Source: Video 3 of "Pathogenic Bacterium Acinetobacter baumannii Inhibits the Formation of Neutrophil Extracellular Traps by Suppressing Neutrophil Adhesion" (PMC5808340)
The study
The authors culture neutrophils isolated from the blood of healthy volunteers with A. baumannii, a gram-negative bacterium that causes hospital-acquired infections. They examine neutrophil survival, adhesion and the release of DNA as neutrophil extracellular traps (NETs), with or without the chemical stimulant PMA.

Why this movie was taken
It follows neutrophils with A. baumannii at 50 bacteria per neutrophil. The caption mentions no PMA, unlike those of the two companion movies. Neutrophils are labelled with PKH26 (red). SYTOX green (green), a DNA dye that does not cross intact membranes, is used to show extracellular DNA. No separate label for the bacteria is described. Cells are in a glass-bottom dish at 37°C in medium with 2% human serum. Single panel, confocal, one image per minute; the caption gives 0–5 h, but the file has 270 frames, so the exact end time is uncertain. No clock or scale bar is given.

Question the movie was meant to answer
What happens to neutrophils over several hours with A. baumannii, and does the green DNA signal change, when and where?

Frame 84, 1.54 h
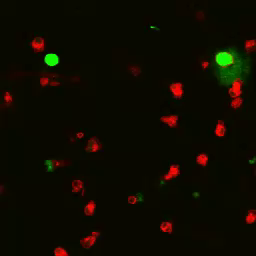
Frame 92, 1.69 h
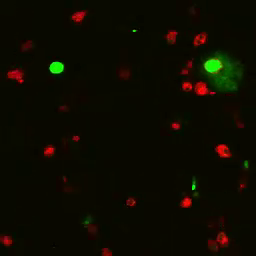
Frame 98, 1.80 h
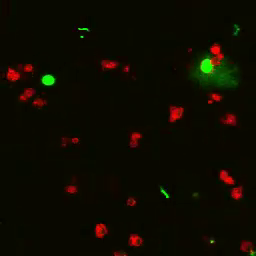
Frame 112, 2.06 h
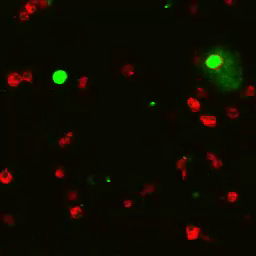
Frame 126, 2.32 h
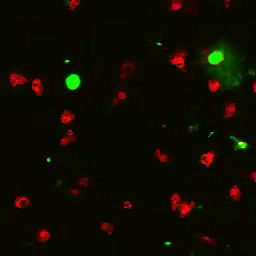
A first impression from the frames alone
A subset of neutrophils appears to stop crawling, one after another, and stays in place for hours while excluding SYTOX. From about 1.5 to 2.3 h onward, PKH26-ringed or dim cells occupy nearly the same four positions through most of the later sampled frames, while other neutrophils keep moving past. Several look broader, dimmer and rougher than the crawling cells. None shows clear, sustained SYTOX entry. Motility arrest without lysis is a response separate from both NET release and normal crawling. It could reflect spreading after bacterial uptake, frustrated phagocytosis, exhaustion, or an early stage of death that is not completed in this movie. Continuous identity is inferred from position.

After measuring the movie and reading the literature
Crawling neutrophils slow; seven settle for hours
In one movie of human neutrophils with Acinetobacter, seven tracked cells hold fixed places from about an hour and a half onward, for about two to three hours, without lasting uptake of the dye that marks dead cells, while the other cells slow down too; the cause is untested.

The cause cannot be tested here: no movie lacks both bacteria and PMA. What can be tested is whether cells stop, and they do: seven of seven followed sites, in one field, are held for hours.

At first neutrophils crawl so actively that none holds a place; early 30-frame medians of red contain only a debris ring and a corpse rim. By frames 91-120 cells sit at the four named sites and at others. Tracking holds each with gaps of at most three frames, far beyond random starting points. Cleaned of debris, duplicates, corpse and border tracks, cells held for 55 minutes number 0 of 25 at frame 11, 6 of 26 at frame 101 and 8 of 35 at frame 191. With those sites removed, the remaining cells slow too, and frames resemble their neighbours more.

Two parts of the description fail. The stops are not sequential: six of seven begin within six frames, the rod cell later. And they share no look: two are large, two dim, three near ordinary.

None of the seven shows sustained SYTOX entry (core green above 40 for at most six frames running, against 227 in the corpse), and they keep changing shape. Five never show green inside, so visible uptake does not explain the stops, though live bacteria are unlabelled.

Evidence against a simple reading: only two of seven are clearly seen to crawl in and stop, two fade in, three are obscured. Corpses move before the stops and sharp rods become commoner, so a small focal change may contribute. A stage shift is excluded, because two debris markers step at different times and are otherwise fixed.

I infer late attachment within a general loss of motility. The paper supplies a plausible but unproven link: bacteria alone raise CD11b at 1 h (Fig 6D), and CD11b block reduces PMA-induced adhesion (Fig S4). Against it, bacteria plus PMA also give high CD11b but low adhesion.

PMA companions are already static or mostly static and later fill with SYTOX, so they test neither onset nor cause. The paper uses this movie for survival only; none of its seven figures plots motility. The nearest opened study reports flattening and uptake with Acinetobacter, not arrest. What is left as new is a small count from one uncontrolled movie.

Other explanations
(1) Small focal-plane change or other field event revealing cells already on the glass (about 20%). FOR: 6 of 7 onsets within 6 frames; dim and rod cells fade in; both corpses translate at about frames 60-97; sharp green rods rise from 1-2 to 6-7 per frame while blurred clumps fall; the fixed green spot dims gradually. AGAINST: the spot steps 12 px at frames 71-75 and then stays at (195,194) through 75-113, whereas the ring is fixed until about 83 and steps at 83-89, so they moved at different times, which a stage shift cannot give; ring peak red is steady; red edge sharpness flat, 0.47 to 0.44; no step in lag-1 correlation; no shared motion of arrested cells in frames 100-240.
(2) Arrest caused by bacterial uptake or frustrated phagocytosis (about 8%). FOR: the rod cell carries a SYTOX-positive rod. AGAINST: 5 of 7 never show core green above 40; the sphere joins the below cell about 90 frames after it stopped. Live bacteria are unlabelled, so not excluded.
(3) Early incomplete death (about 7%). AGAINST: shape changes; no sustained SYTOX. No annexin V, so apoptosis is not excluded.
(4) Different cells replacing each other: unlikely given gaps of at most 3 frames and the random-start null; weakest at (68,193) and (232,115) before about frame 140, where steps are largest and cells pass.
(5) Phototoxicity or ageing as the cause: untestable here, and compatible with the best explanation.

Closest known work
Nearest opened: PMC5496873 (passages): human neutrophils with Acinetobacter, time-lapse; cells flatten, phagocytose for 4 h, engorged ones die after 3 h, NETs. Same: species pair, flattening on glass or plastic. Differs: MOI about 100 with centrifugation, and no speed or arrest measurement in the passages read. LEFT AS NEW: the count and timing of non-lysing arrest and the slowing, in one uncontrolled field. PMC5808340 (source, opened): survival, adhesion at 30 min, CD11b rise at 1 h; no motility. PMC5423591 (passages): 3 h live imaging with bacteria; neutrophils stay viable with E. coli; no arrest in passages read. PMC6422936 (passages): LPS raises spontaneous migration of HL-60 neutrophil-like cells, the opposite direction. PMC6177179 (not opened; abstract opening): reduced spontaneous neutrophil velocity in sepsis. PMC4338182 (not opened): integrins and neutrophil motility in gels, many cells motile at 48 h, so ageing alone need not stop neutrophils.

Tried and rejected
Duplicate frames: none. Splice near frame 90: no correlation step. Global defocus: sharpness flat, small plane change not excluded. Stage shift: ring and spot step at different times. Chance occupancy: null 0.7-6.7%. Sequential onset: rejected. Shared broad, dim morphology: rejected. My own first counts were inflated by duplicates, debris and border tracks and are corrected. Step medians alone are weak because of random matches. Seed s10 was the (235,186) cell again. A first window for the green spot suggested it vanished at frame 74; it had moved.

